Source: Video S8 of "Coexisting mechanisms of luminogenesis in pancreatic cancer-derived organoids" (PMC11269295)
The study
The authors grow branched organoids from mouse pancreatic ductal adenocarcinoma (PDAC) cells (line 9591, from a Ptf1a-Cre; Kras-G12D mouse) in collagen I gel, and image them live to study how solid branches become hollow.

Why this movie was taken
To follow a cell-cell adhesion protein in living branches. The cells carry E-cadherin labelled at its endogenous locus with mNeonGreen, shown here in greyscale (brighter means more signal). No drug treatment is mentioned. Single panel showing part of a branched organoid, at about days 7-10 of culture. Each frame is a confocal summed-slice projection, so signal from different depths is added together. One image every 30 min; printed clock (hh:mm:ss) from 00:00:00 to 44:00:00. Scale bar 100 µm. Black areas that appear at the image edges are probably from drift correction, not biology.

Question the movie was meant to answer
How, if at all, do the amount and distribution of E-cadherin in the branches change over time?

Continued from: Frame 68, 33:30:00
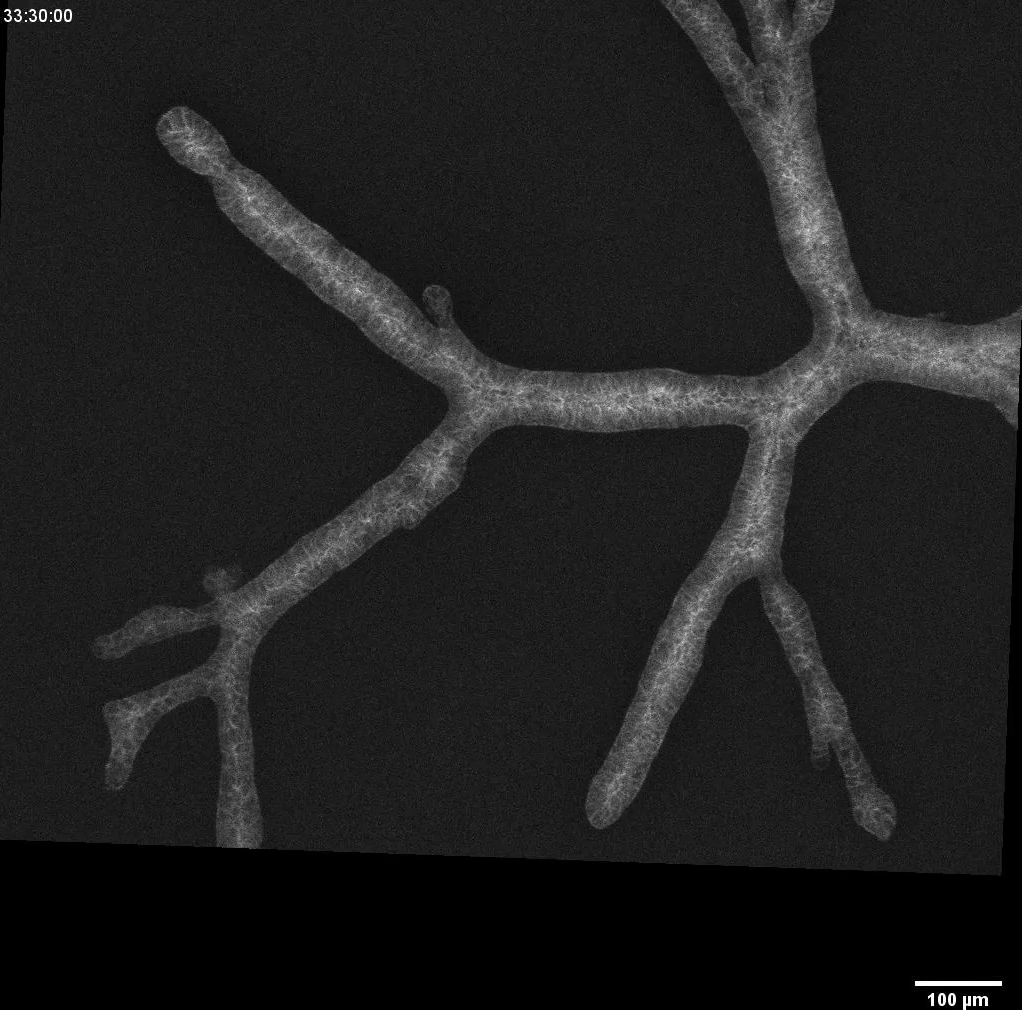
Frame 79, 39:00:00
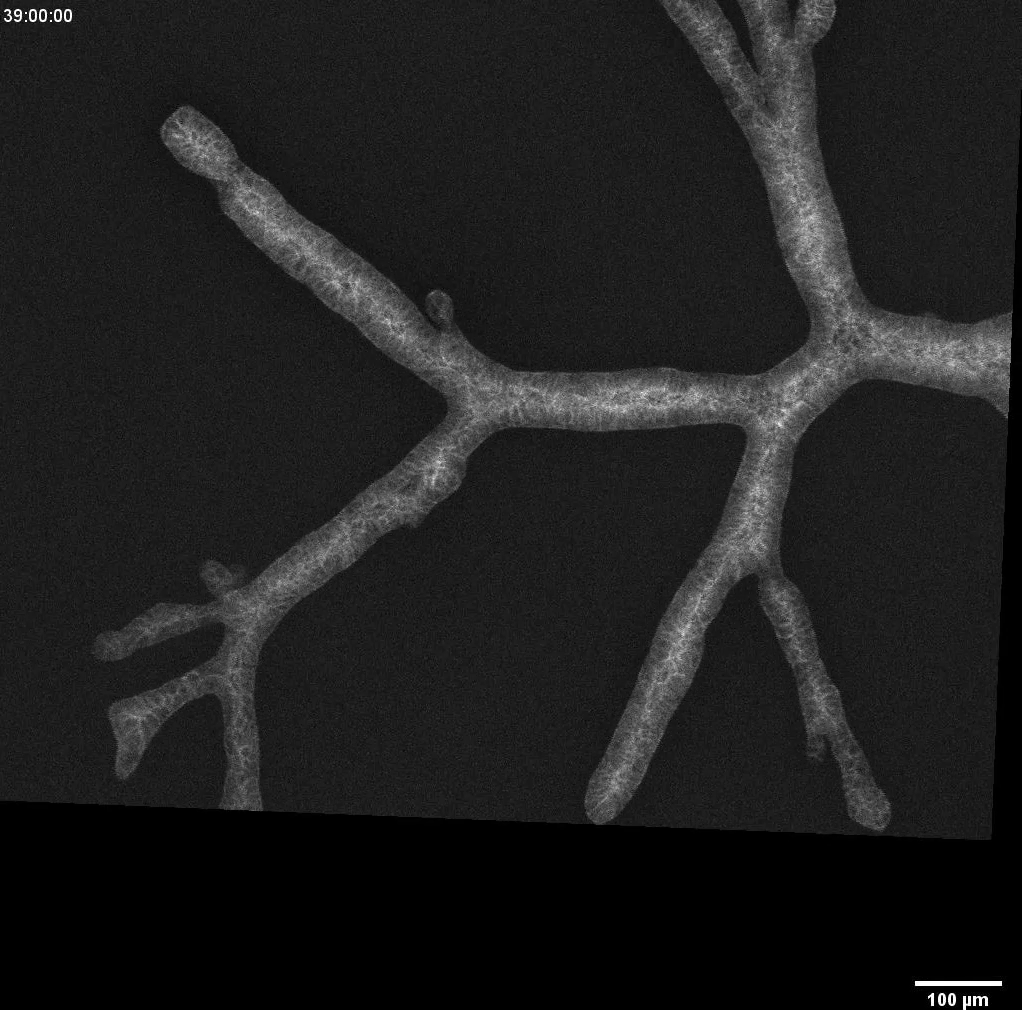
The trunk cells are maintaining their radial arrangement around the branch axis, with little growth or movement. In the horizontal trunk, cell outlines still run across both margins like a palisade, flanking a bright, dense middle, though no more strikingly than at 28:00; in the upper-left branch the crosswise pattern has become somewhat stronger. This fits cells already spanning from the collagen toward the axis and holding strong inner contacts. The middle remains a broad, patchy mesh, so the narrow line lost earlier has not re-formed. Small dark gaps there and at the upper-right junction could be tiny openings or cell interiors; no continuous cavity is evident.

The lower-left trunk keeps its jagged seam and, near its upper end, the bright star-shaped focus where outlines have converged since about 28:00, probably the shared inner contacts of several cells. Beside that focus, a dark oval roughly 15 µm across becomes distinct by about 35:00 and stays in place. It lies to one side of the focus and is the size of a cell, so it may be a cell interior rather than a lumen. The fine axial line in the downward branch shifts and breaks up, so alignment there is still reversible.

E-cadherin rises by less than 10%, with trunk widths nearly unchanged. Most tips stay blunt; the lower-right one smooths and draws back by roughly 10 µm, and the upper-left cap also retreats slightly.

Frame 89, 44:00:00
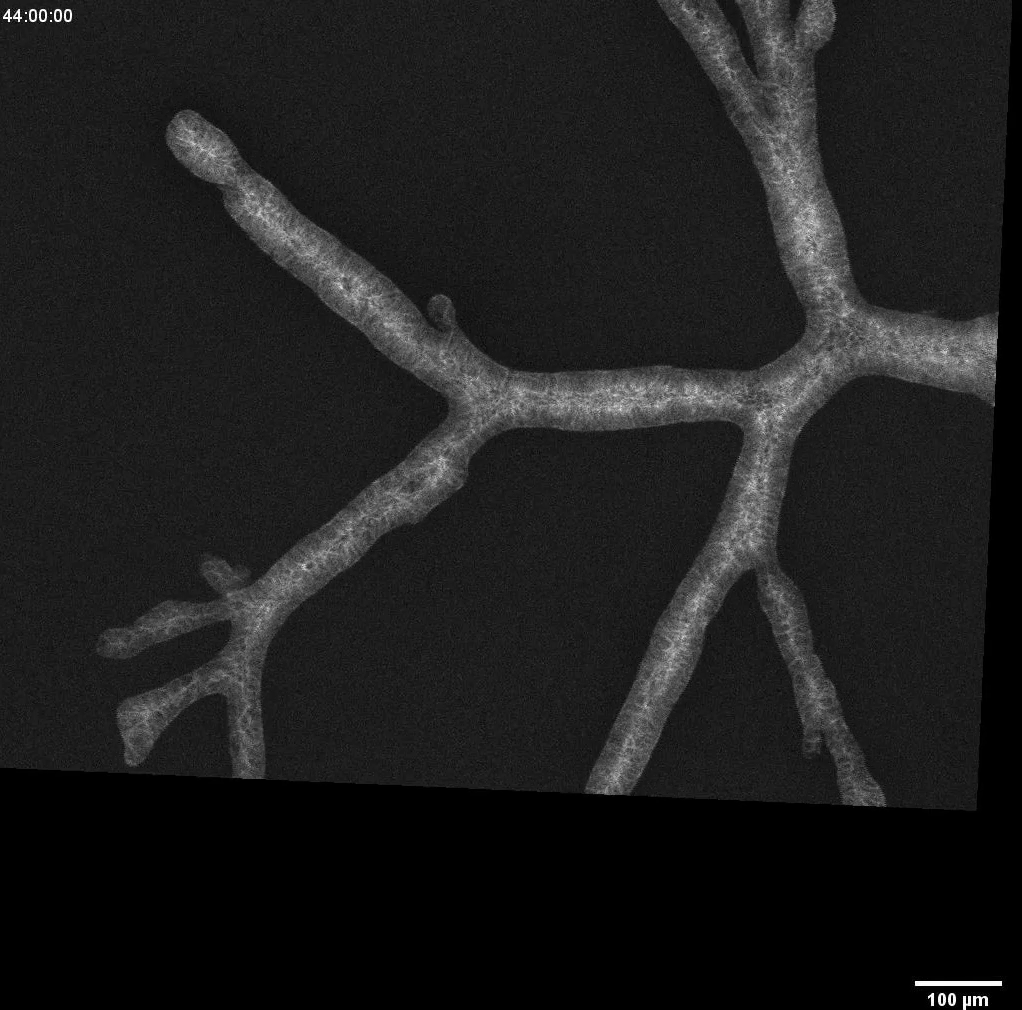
The trunks have almost stopped changing in width and E-cadherin, and the first convincing candidate microlumen now appears on a branch axis. In the lower half of the lower-left trunk, a round dark spot about 7 µm across emerges on the axial seam by about 40:30 and deepens to roughly half the brightness of its surroundings by 44:00, with strong E-cadherin beside it. Its axial place and steady deepening favour a small lumen opening between adherent cells, though a single cell's interior is not excluded. The larger dark oval near that trunk's upper end also remains, but it was already distinct before this interval.

The horizontal trunk keeps a broad, patchy bright middle between palisade-like margins, with fine dark breaks toward the central junction and no continuous cavity. The long branch below the central junction holds a coherent, though shifting, axial line, and outlines in the upper-left cap converge on an inner streak. The far lower-left tip shortens slightly and thickens.

Across 44 h, E-cadherin signal rose about 2.5- to 3-fold in most trunks and about 4.5-fold in the lower-left one, while widths grew by only about 25-60%. The clearest change is therefore more E-cadherin. Its distribution changes too, but less: it lags at the collagen-facing rim and lines increasingly crosswise, elongated cells, probably reflecting polarisation before full hollowing.

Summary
E-cadherin binds neighbouring cancer cells together and, in other epithelia, couples their actin, so a branch can reshape without falling apart. At 00:00 the cells form thin, apparently solid cords with an E-cadherin mesh throughout and mostly slender tips. By 06:00 several ends round up. Tips then alternate between protruding and rounding: the upper-left cap advances by 11:30, while the far lower-left tip withdraws from about 11:30 to 28:00. Trunks thicken meanwhile; the horizontal trunk widens from roughly 48 to 65-68 µm, mostly by 22:30, probably through proliferation, inward packing or cell elongation. E-cadherin signal rises much more than width. Outlines begin to run across trunk margins by about 17:00 in the upper trunk, 22:30 in the horizontal trunk and 28:00 in the lower-left one, suggesting cells orienting between the collagen and an inner, apical-like side. This order is plastic: a narrow axial line in the horizontal trunk at 28:00 breaks up by 33:30 and does not clearly return. A round dark spot on the lower-left trunk's axis, deepening from about 40:30 to 44:00, is the best candidate microlumen; no continuous cavity forms.

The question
E-cadherin increases strongly. Signal above a nearly steady background rises from the first hours, about 2.5- to 3-fold in most trunks and 4.5-fold in the lower-left one, mostly by 28:00 and then slowly to a near plateau. Trunks widen only 25-60%, so thicker branches in a summed projection explain a minority of it; more E-cadherin per cell, or tighter cell packing, must supply the rest. The distribution changes more subtly. The axis was already brighter than the wall at 00:00 and does not gain on the mid-wall. Instead the collagen-facing rim lags, most clearly from 17:00 to 33:30: the axis-to-rim ratio in the horizontal trunk goes from about 1.7 to 2.2. E-cadherin thus stays on lateral and inner contacts, and adhesion is not lost before hollowing. Depth summing limits finer claims; single optical sections with an apical marker would settle whether the inner side is apical, and cell counts would give the amount per cell.

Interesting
1. Branches thicken with little net lengthening, and the lower-left trunk even shortens by about 5% between its forks. In this organoid system, branches stop elongating and start widening after day 9, when the organoid pulls on its collagen (PMC9445099). Contraction and rising adhesion may together turn invasion into wall building. The widening is clear, the cause uncertain; counting nuclei and divisions in 3D while imaging collagen would separate proliferation, elongation and contraction.

2. Neighbouring tips act independently: around 17:00-22:30 the far lower-left tip withdraws while the nearby side branch extends. Most tips are quieter after 28:00, once radial order is established and E-cadherin is high. Local matrix or contractility may control each tip, and polarity may restrain protrusion. I am confident of the behaviour, not the link; imaging collagen and myosin together, then perturbing polarity or contractility locally, would test it.

3. The candidate microlumen opens beside strong E-cadherin, after the trunk has gained most of its signal. If it is a lumen, fluid would have to part contacts that are adhesive rather than weakened, and the axial seam may be its path: such organoids form central "fault lines" where microlumens nucleate and fuse (PMC9445099). Confidence is moderate that the gap is real and low that it is fluid-filled; a fluid dye, longer imaging and lowering E-cadherin would test it. The upper-left cap, with outlines converging on an inner streak beyond its narrow neck, may be polarising as a separate unit.

